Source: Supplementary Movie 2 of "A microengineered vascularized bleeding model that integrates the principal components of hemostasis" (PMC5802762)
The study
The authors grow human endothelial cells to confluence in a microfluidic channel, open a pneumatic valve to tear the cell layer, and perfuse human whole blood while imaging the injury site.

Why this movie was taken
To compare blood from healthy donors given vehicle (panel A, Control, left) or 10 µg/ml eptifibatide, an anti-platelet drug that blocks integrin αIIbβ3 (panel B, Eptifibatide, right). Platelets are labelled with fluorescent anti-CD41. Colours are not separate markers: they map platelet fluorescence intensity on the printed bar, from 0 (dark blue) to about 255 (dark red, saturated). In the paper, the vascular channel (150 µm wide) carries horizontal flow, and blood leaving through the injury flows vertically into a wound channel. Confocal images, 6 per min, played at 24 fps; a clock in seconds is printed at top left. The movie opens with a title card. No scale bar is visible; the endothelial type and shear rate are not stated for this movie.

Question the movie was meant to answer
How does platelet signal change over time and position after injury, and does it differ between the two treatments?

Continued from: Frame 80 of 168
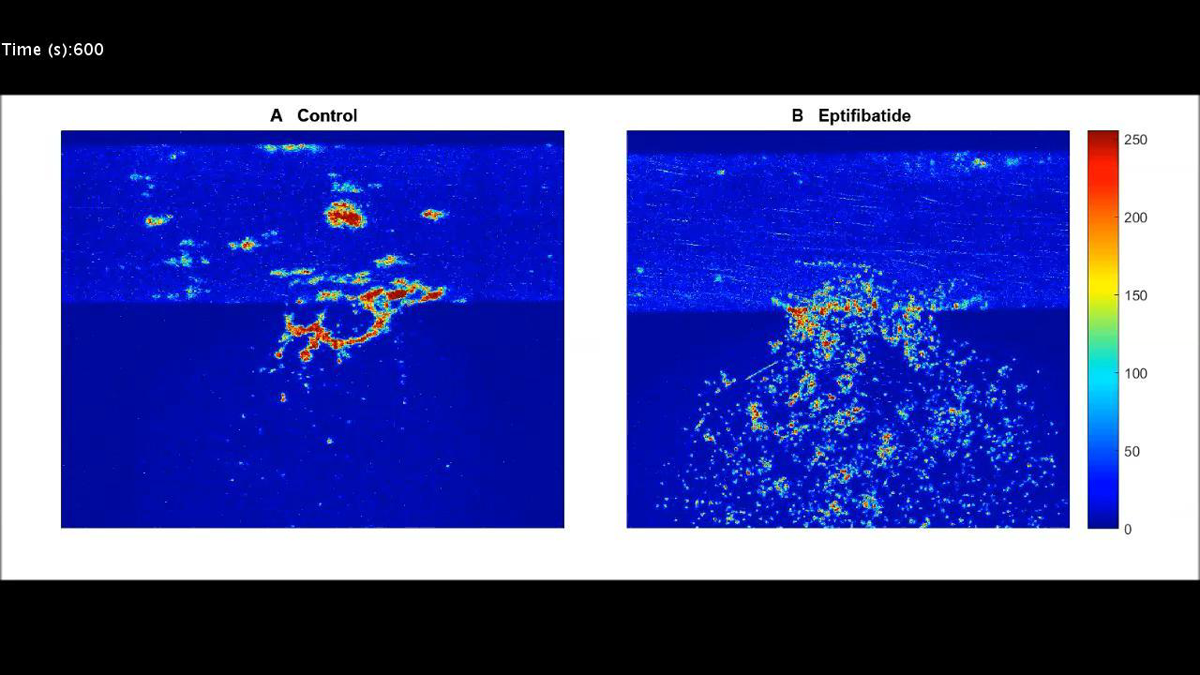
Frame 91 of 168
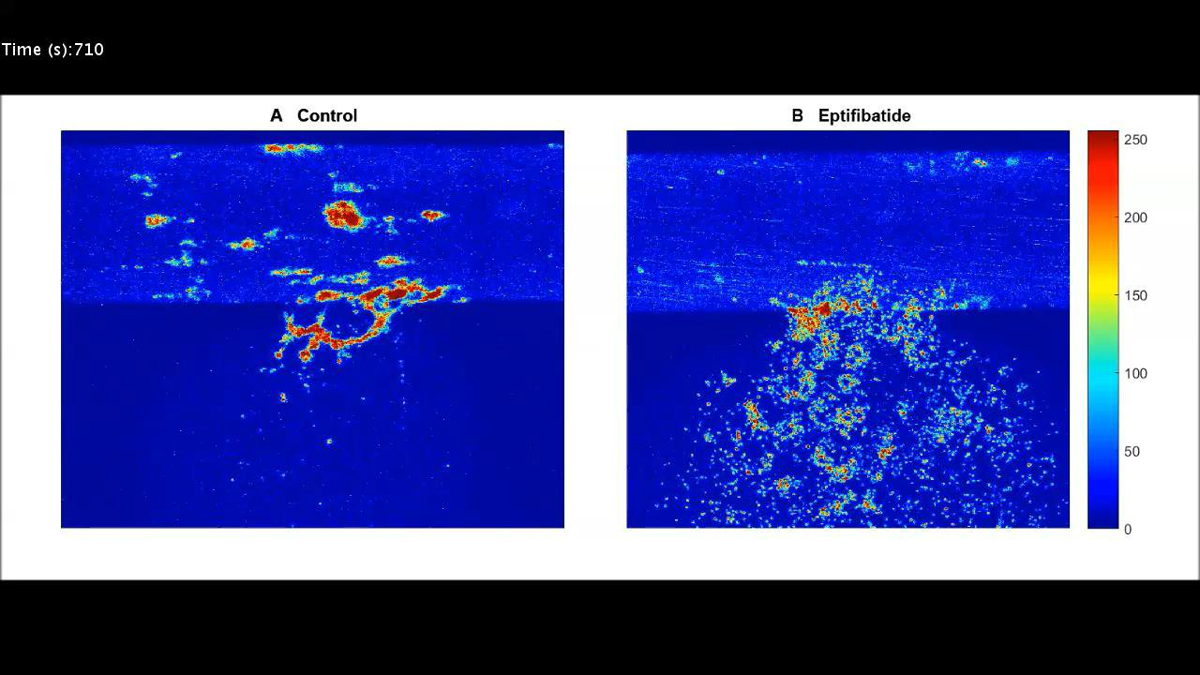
Eptifibatide-treated platelets are now packing one flank of the wound into a compact mass. Between 600 and 710 s the grainy deposit there fills in steadily: its area above 200 rises by about 60%, to roughly a quarter of the flank, and it saturates where it meets the vessel edge. The flank was already the densest site, so local ADP, thromboxane or thrombin may be recruiting platelets, with residual αIIbβ3 or von Willebrand factor holding them; contraction could also tighten the mass. Cohesion is therefore slow and local rather than absent.

The opposite flank stays porous. The fan of attached platelets keeps spreading at the same pace as before, gaining about a quarter in area as clusters enlarge. Streaks cross the wound channel throughout, some curving through its outer parts, so blood probably still escapes and feeds the fan despite the denser flank.

Control platelets keep the crescent and its pocket almost unchanged, with hardly any new deposits beyond. Inside the vessel, the wall arm thickens and luminal deposits gain nearly 30% in area, so capture continues steadily on the blood-facing side.

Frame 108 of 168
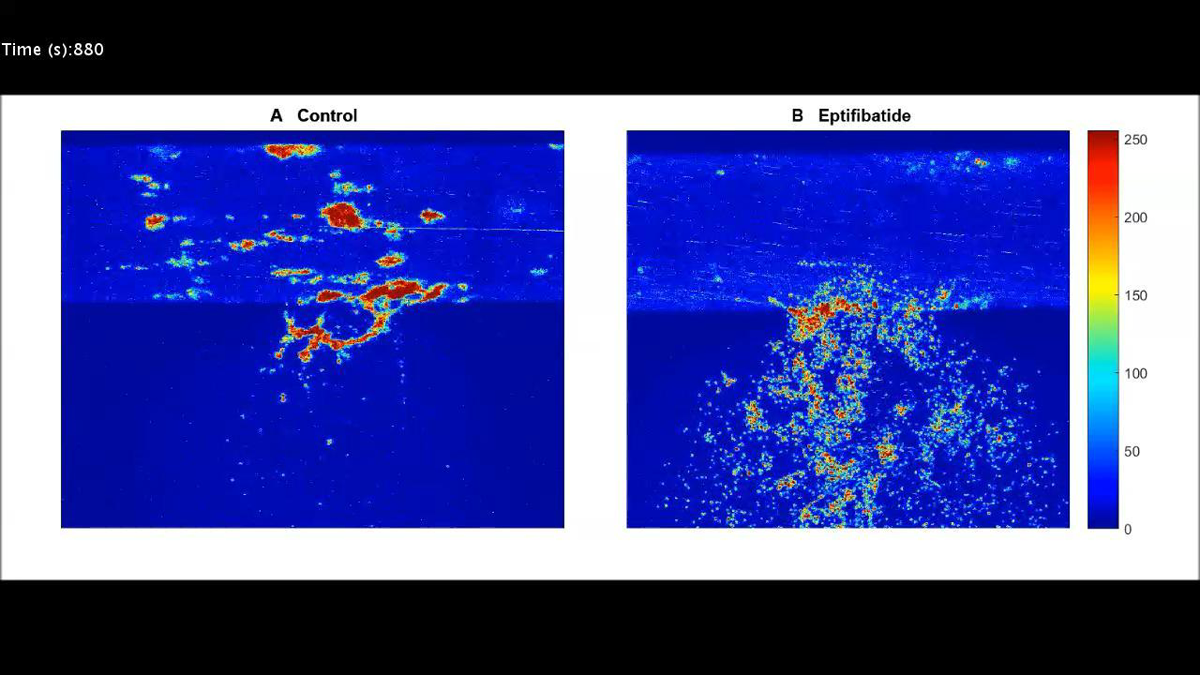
Eptifibatide-treated platelets are now consolidating beyond the wound rather than closing it. From 710 to 880 s, attached clusters along the middle of the fan enlarge and partly join into a ragged column running away from the mouth; its area grows by more than half and its part above 200 doubles, while the outer fan gains only about a tenth. Escaping blood probably delivers most platelets along this axis, and residual αIIbβ3 or von Willebrand factor could link them. Local cohesion therefore persists, yet the column stays porous and the opposite flank remains granular. Streaks in the wound channel become shorter after about 800 s but still cross it at 880 s, so the leak may be easing and has not ended.

Control platelets keep the crescent and its pocket, adding almost nothing beyond. Their vessel-side arm becomes thicker and more saturated, the aggregate on the opposite wall grows, and saturated luminal area nearly doubles. Long bright streaks cross the vessel at 820 and 880 s, probably fast-moving aggregates; the second starts visually beside the largest luminal aggregate, but detachment cannot be established because that aggregate does not visibly shrink.

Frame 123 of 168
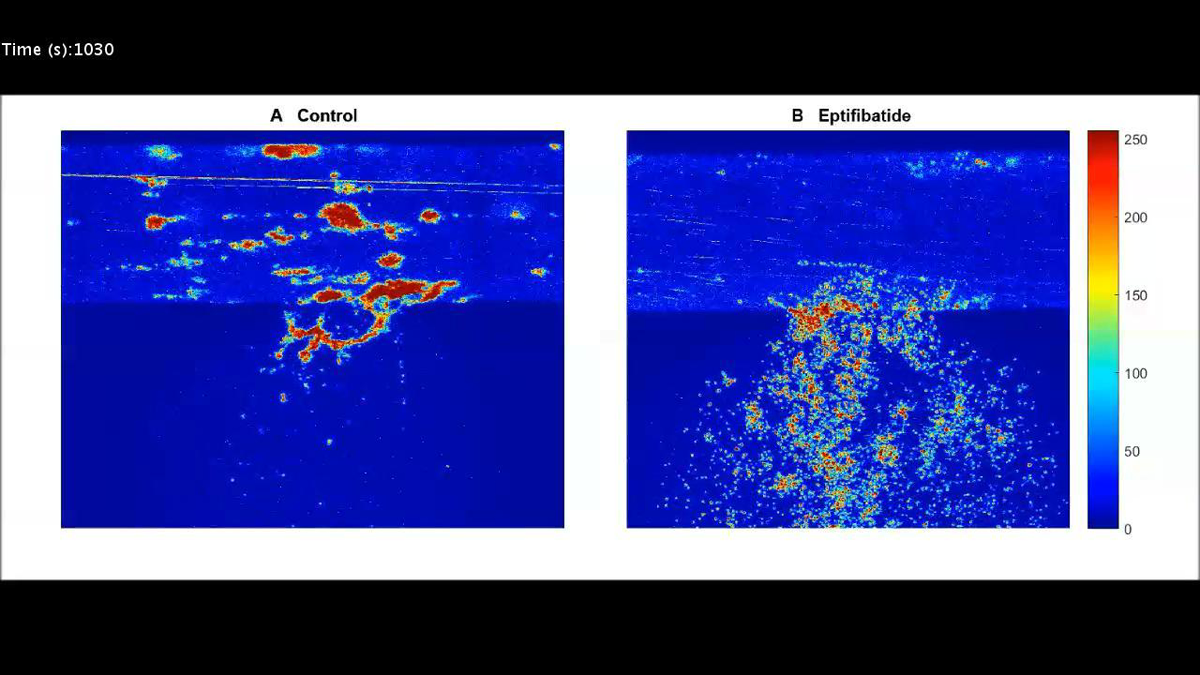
Eptifibatide-treated platelets are still rearranging in the column beyond the wound. From 880 s, some clusters near its far end shift or disappear and its gaps fill with small spots; change then continues at a similar pace to 1030 s. Outflow probably displaces weakly held clusters while others lodge, as partial αIIbβ3 blockade would allow, so the consolidation I described was less stable than it looked. Clusters to the sides barely move, which shows that they are attached and makes a whole-field shift unlikely. The whole fan still gains about a fifth in area, but streaks in the wound channel become rarer and fainter, the last clear one at about 960 s, so escape of platelets is probably declining. The dense flank hardly grows, and the opposite flank stays porous.

Control platelets keep the crescent and its pocket unchanged, while the vessel-side arm extends slightly along the wall and luminal deposits gain about a quarter in area. Long streaks cross the vessel again at 950, 1010 and 1030 s. These span the whole field, and similar ones crossed before 300 s when the largest aggregate was small, so they are probably aggregates formed elsewhere.

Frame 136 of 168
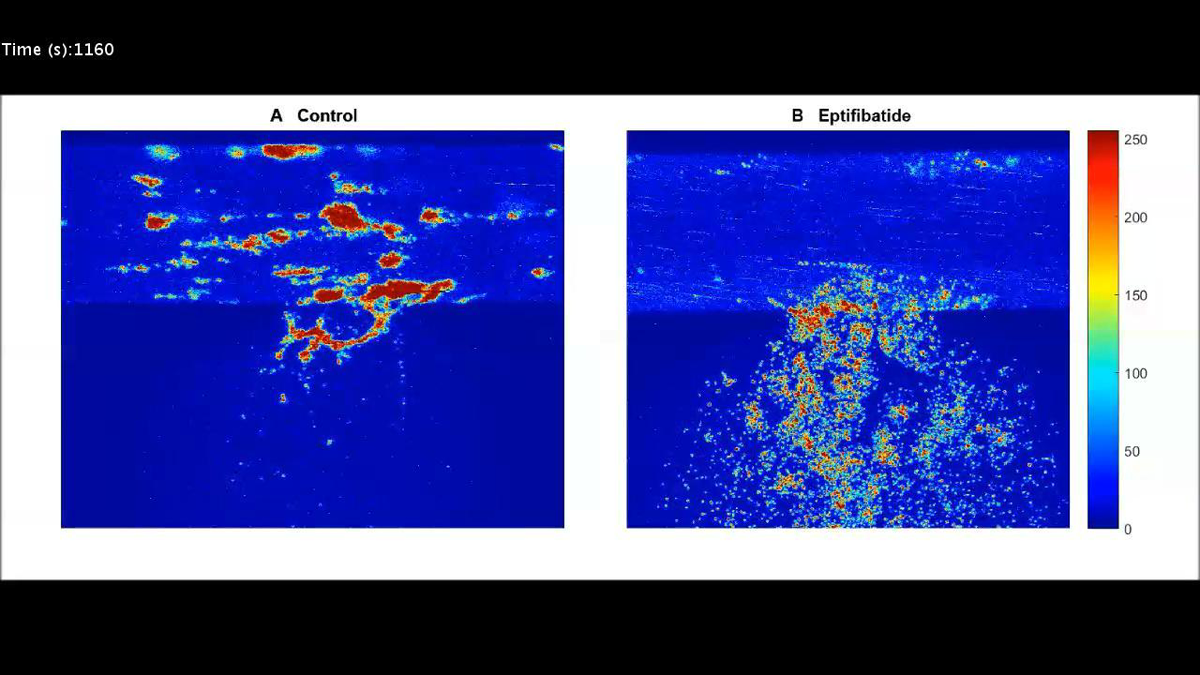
Eptifibatide-treated platelets are tightening the deposit they hold while still adding to it. Between 1030 and 1160 s, clusters in the half of the column nearest the mouth merge into larger CD41-saturated patches, with a third more area above 200. The outer fan also fills in by nearly a fifth. From about 1090 s, the far margin of the previously porous opposite flank gathers into a denser, curved edge. Residual αIIbβ3 or von Willebrand factor could support this packing; contraction or outflow pressing platelets together are alternatives. A nearly empty pocket persists beyond that edge, so partial blockade still leaves separate masses rather than one continuous plug. No unmistakable streaks cross the wound channel now, so platelet outflow is probably weak, although the growing fan shows that some still arrive.

Control platelets leave the crescent and its pocket almost unchanged but keep building inside the vessel, where deposits gain about a quarter in area. Small aggregates enlarge and begin to link into rows along the flow, and a short new deposit trails from the vessel-side arm along the wall. Captured platelets probably recruit passing ones through ADP, thromboxane and intact αIIbβ3, so quieting at the wound does not mean capture has stopped elsewhere.

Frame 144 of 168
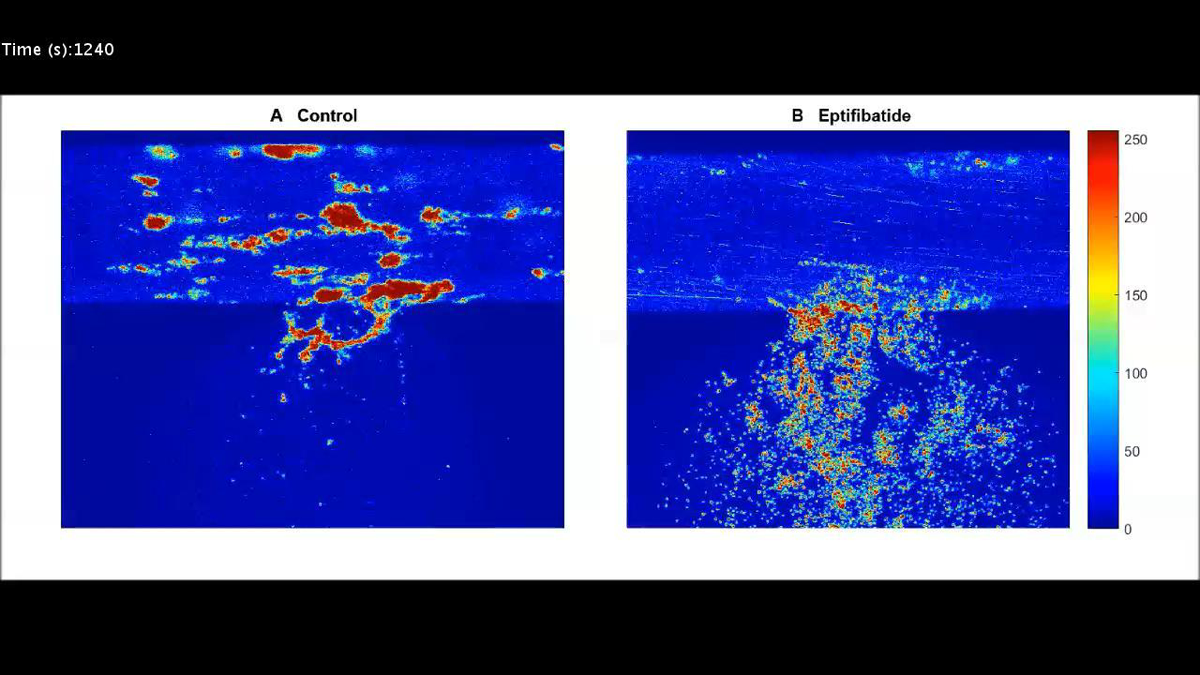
Eptifibatide-treated platelets stop gaining ground over these 80 s: the dense flank, the empty pocket and the outer fan stay in place, and the fan's area no longer rises, with only slight shifts in brightness among column clusters. No streaks cross the wound channel after about 1180 s, so platelets have probably almost ceased to escape into it. The fan may therefore have stopped growing because little blood reaches it, even though long streaks remain plentiful in the vessel at 1200 and 1240 s. A porous, divided deposit seems enough to hold back platelets by now, although the loss of plasma and red cells cannot be seen here.

Control platelets keep the crescent, its pocket and the sparse specks beyond it unchanged, but capture inside the vessel goes on: luminal deposits gain about a tenth in area, at a rate similar to before, as rows thicken and faint new rows of small deposits appear beside the existing aggregates. The vessel-side arm has stopped spreading. The contrast in shape persists, a compact control plug with luminal growth against a porous eptifibatide deposit with little.

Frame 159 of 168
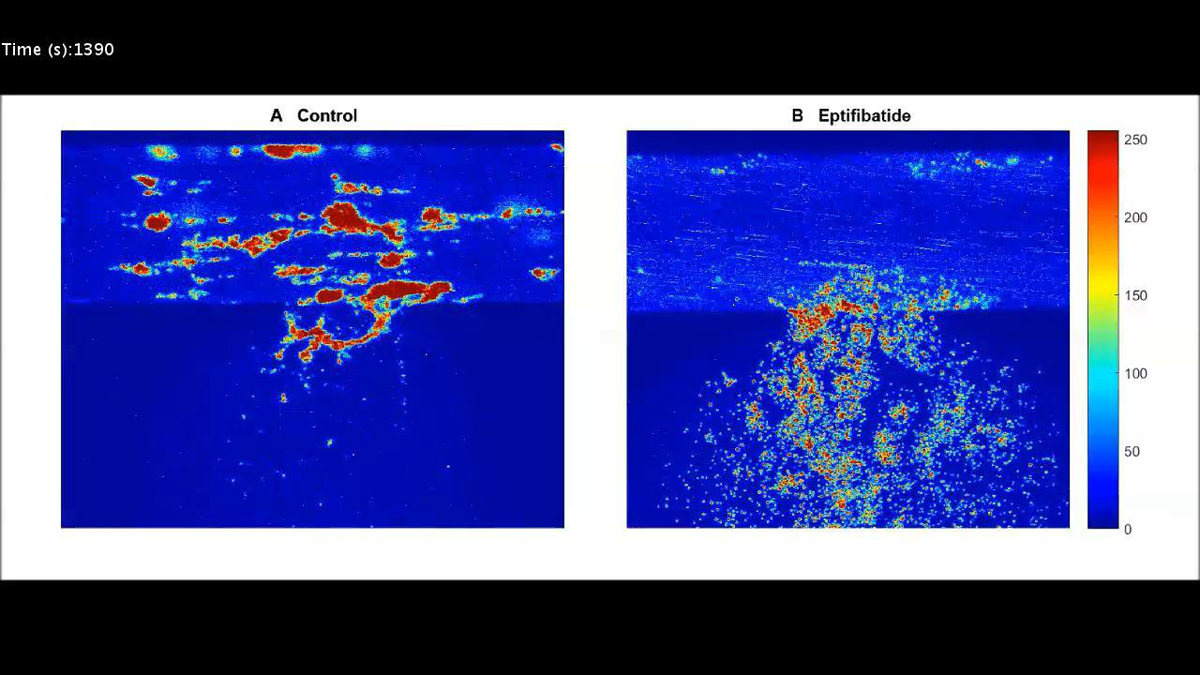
Control platelets keep adding to aggregates inside the vessel while the wound plug stays put. Over these 150 s luminal deposits gain about 20% in area and their saturated part about 30%, as fast as at any earlier stage. Deposits upstream of the largest aggregate fill in and link into more continuous rows along the flow, and the faint row beside its tail brightens and, by about 1340 s, nearly reaches the neighbouring round aggregate. Intact αIIbβ3 probably lets held platelets capture passing ones, and flow would stretch that growth into lines. The crescent, its pocket and the sparse specks beyond do not change, so this late growth is luminal rather than wound-sealing.

Eptifibatide-treated platelets keep the same dense flank, porous column and outer fan, with only slight brightness changes among clusters. Streaks still fill their vessel at 1390 s, and diffuse CD41 signal rises along the injured wall, so platelets still pass. The wound channel stays free of streaks, so the simplest reading is that platelets no longer reach the fan; balanced gains and losses are less likely. The porous deposit has probably become nearly tight to platelets, but flow is not measured.

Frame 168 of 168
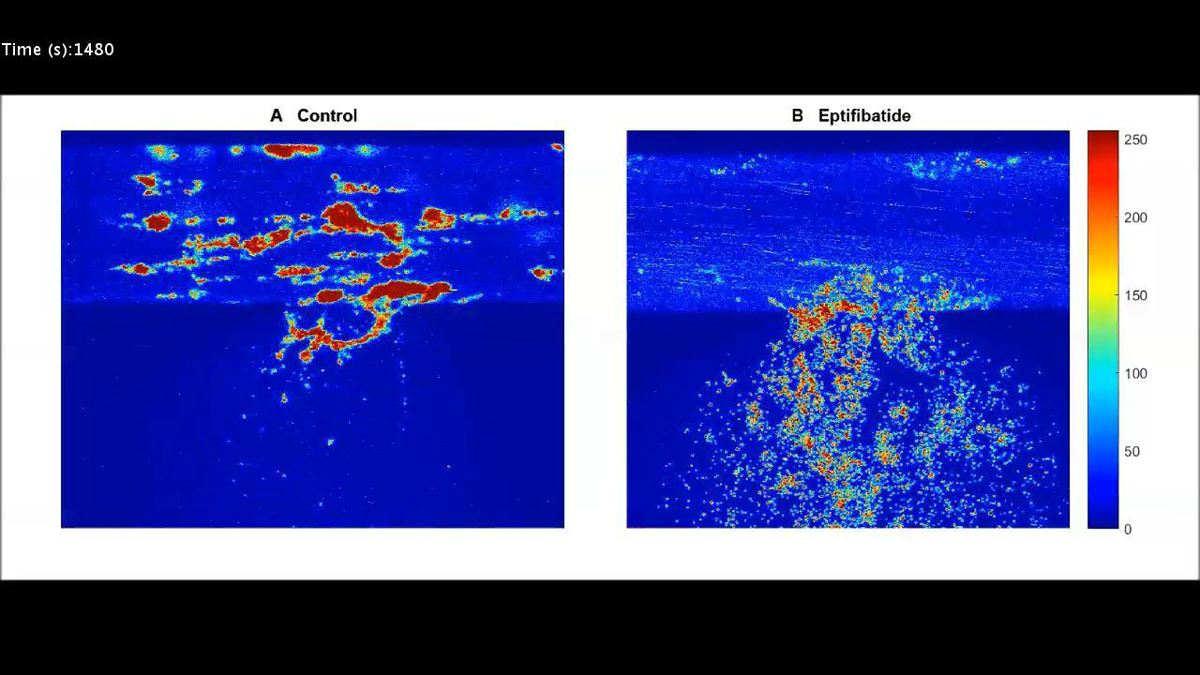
Both wound deposits end the movie steady: over these last 90 s neither changes its outline, and no attached mass visibly breaks away. Control platelets still add slightly to the luminal aggregates, about 5–10% in area, including the round one beside the largest. A short streak in their vessel at 1410 s shows that platelets still move past the deposits. Streaks also persist in the eptifibatide vessel but not in its wound channel, so blood still flows by while platelet escape appears to have ended; saturated CD41 would hide added depth.

Across the whole movie, the treatments differ more in where and how platelets are held than in whether they stick. Control platelets formed a thin, cohesive crescent early, with no platelet streaks beyond it after about 170 s, then grew mainly inside the vessel. Eptifibatide-treated platelets were captured too, but escaped for most of the movie and spread far into the wound channel as a porous deposit, probably because weakened αIIbβ3 bridging let escaping blood carry them onward. That link is tentative: two other control recordings from the same study also show platelets spread well into the wound channel, and one sample per treatment cannot exclude differences in donor or injury size.

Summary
Human platelets in flowing blood were captured at a torn endothelial layer, where exposed collagen and von Willebrand factor (VWF) probably caught them and αIIbβ3 linked them together. Control platelets gathered at the wound from 50–60 s and formed a nearly continuous crescent within about 10 s. It spread until about 160–190 s, then brightened within an almost fixed outline to about 390–460 s. Platelet streaks beyond it ended at about 170 s. Growth then moved into the vessel, where aggregates kept enlarging to the end (about 40% more area after 1160 s) without a clear slowdown until the last 90 s.

Eptifibatide-treated platelets began sticking between 70 and 90 s, probably because labelled blood arrived later. They stayed granular and, from 130 s, spread as a fan into the wound channel. One flank packed densely, and an axial column thickened and rearranged. Streaks of escaping platelets were clear until about 960 s and absent after about 1180 s; the fan stopped growing at about the same time, probably because delivery to it ended. Separate masses and gaps remained at 1480 s. Adhesion and local cohesion persisted, but no compact plug formed.

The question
Partly answered. Platelet signal rose at the wound within seconds of apparent blood arrival in both samples, but its later distribution differed. Control signal stayed in a compact crescent, then grew mainly inside the vessel (frames 29, 59, 123, 168). Eptifibatide signal spread far into the wound channel as a porous deposit, with little luminal build-up (frames 59, 123, 168), and platelets kept escaping for far longer. These differences are clear in this pair; the drug as their cause is not. There is one sample per treatment, onsets differ by 10–40 s, and donor or injury size may differ. Other control movies of the same study (1 and 3) also show platelets spread through the wound channel, so a fan alone does not mark the drug. Streaks report labelled platelets, not bleeding; the authors' supplement calls bleeding times similar in both conditions. The drug panel repeats about every third image, so its timing is coarser. Saturation hides added depth, so total accumulation cannot be compared.

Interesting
1. Control platelets built aggregates inside the vessel away from the tear, later linked into rows and still growing at the end; the drug sample had only faint wall patches. Luminal growth may need αIIbβ3 more than wound capture does, since platelets without working αIIbβ3 coat collagen as a flat layer without stacking [PMC10443630], or the control endothelium may have been damaged: Movie 5 shows gaps and annexin-V-positive cells extending into the vessel. Confidence: observation high, cause low. Test: replicate with the same donor, staining endothelial junctions and VWF.

2. The control crescent densified in place: between 190 and 390 s its area fell by only about 7% while its part above 150 more than doubled, and it kept an open pocket on its vessel side. Contraction is plausible, because the study's control movie 3 reports labelled platelets displaced toward the vessel and against flow, and its eptifibatide movie 4 does not; added platelets would look similar here. Confidence: high for densification, low to moderate for contraction. Test: inhibit myosin with blebbistatin and track individual platelets in three dimensions.

3. Eptifibatide-treated platelets packed one flank, enlarged clusters far downstream, and stopped escaping after about 1180 s without closing their gaps. Residual αIIbβ3, VWF–GPIb bridging or fibrin could hold them, and unlabelled fibrin or red cells could fill the gaps; in control Movie 1, fibrin(ogen) builds up among scattered platelets as the outflow stops. Confidence: growth and loss of streaks high, mechanism low. Test: raise the dose, block GPIb, inhibit thrombin, and image fibrin, red cells and P-selectin.

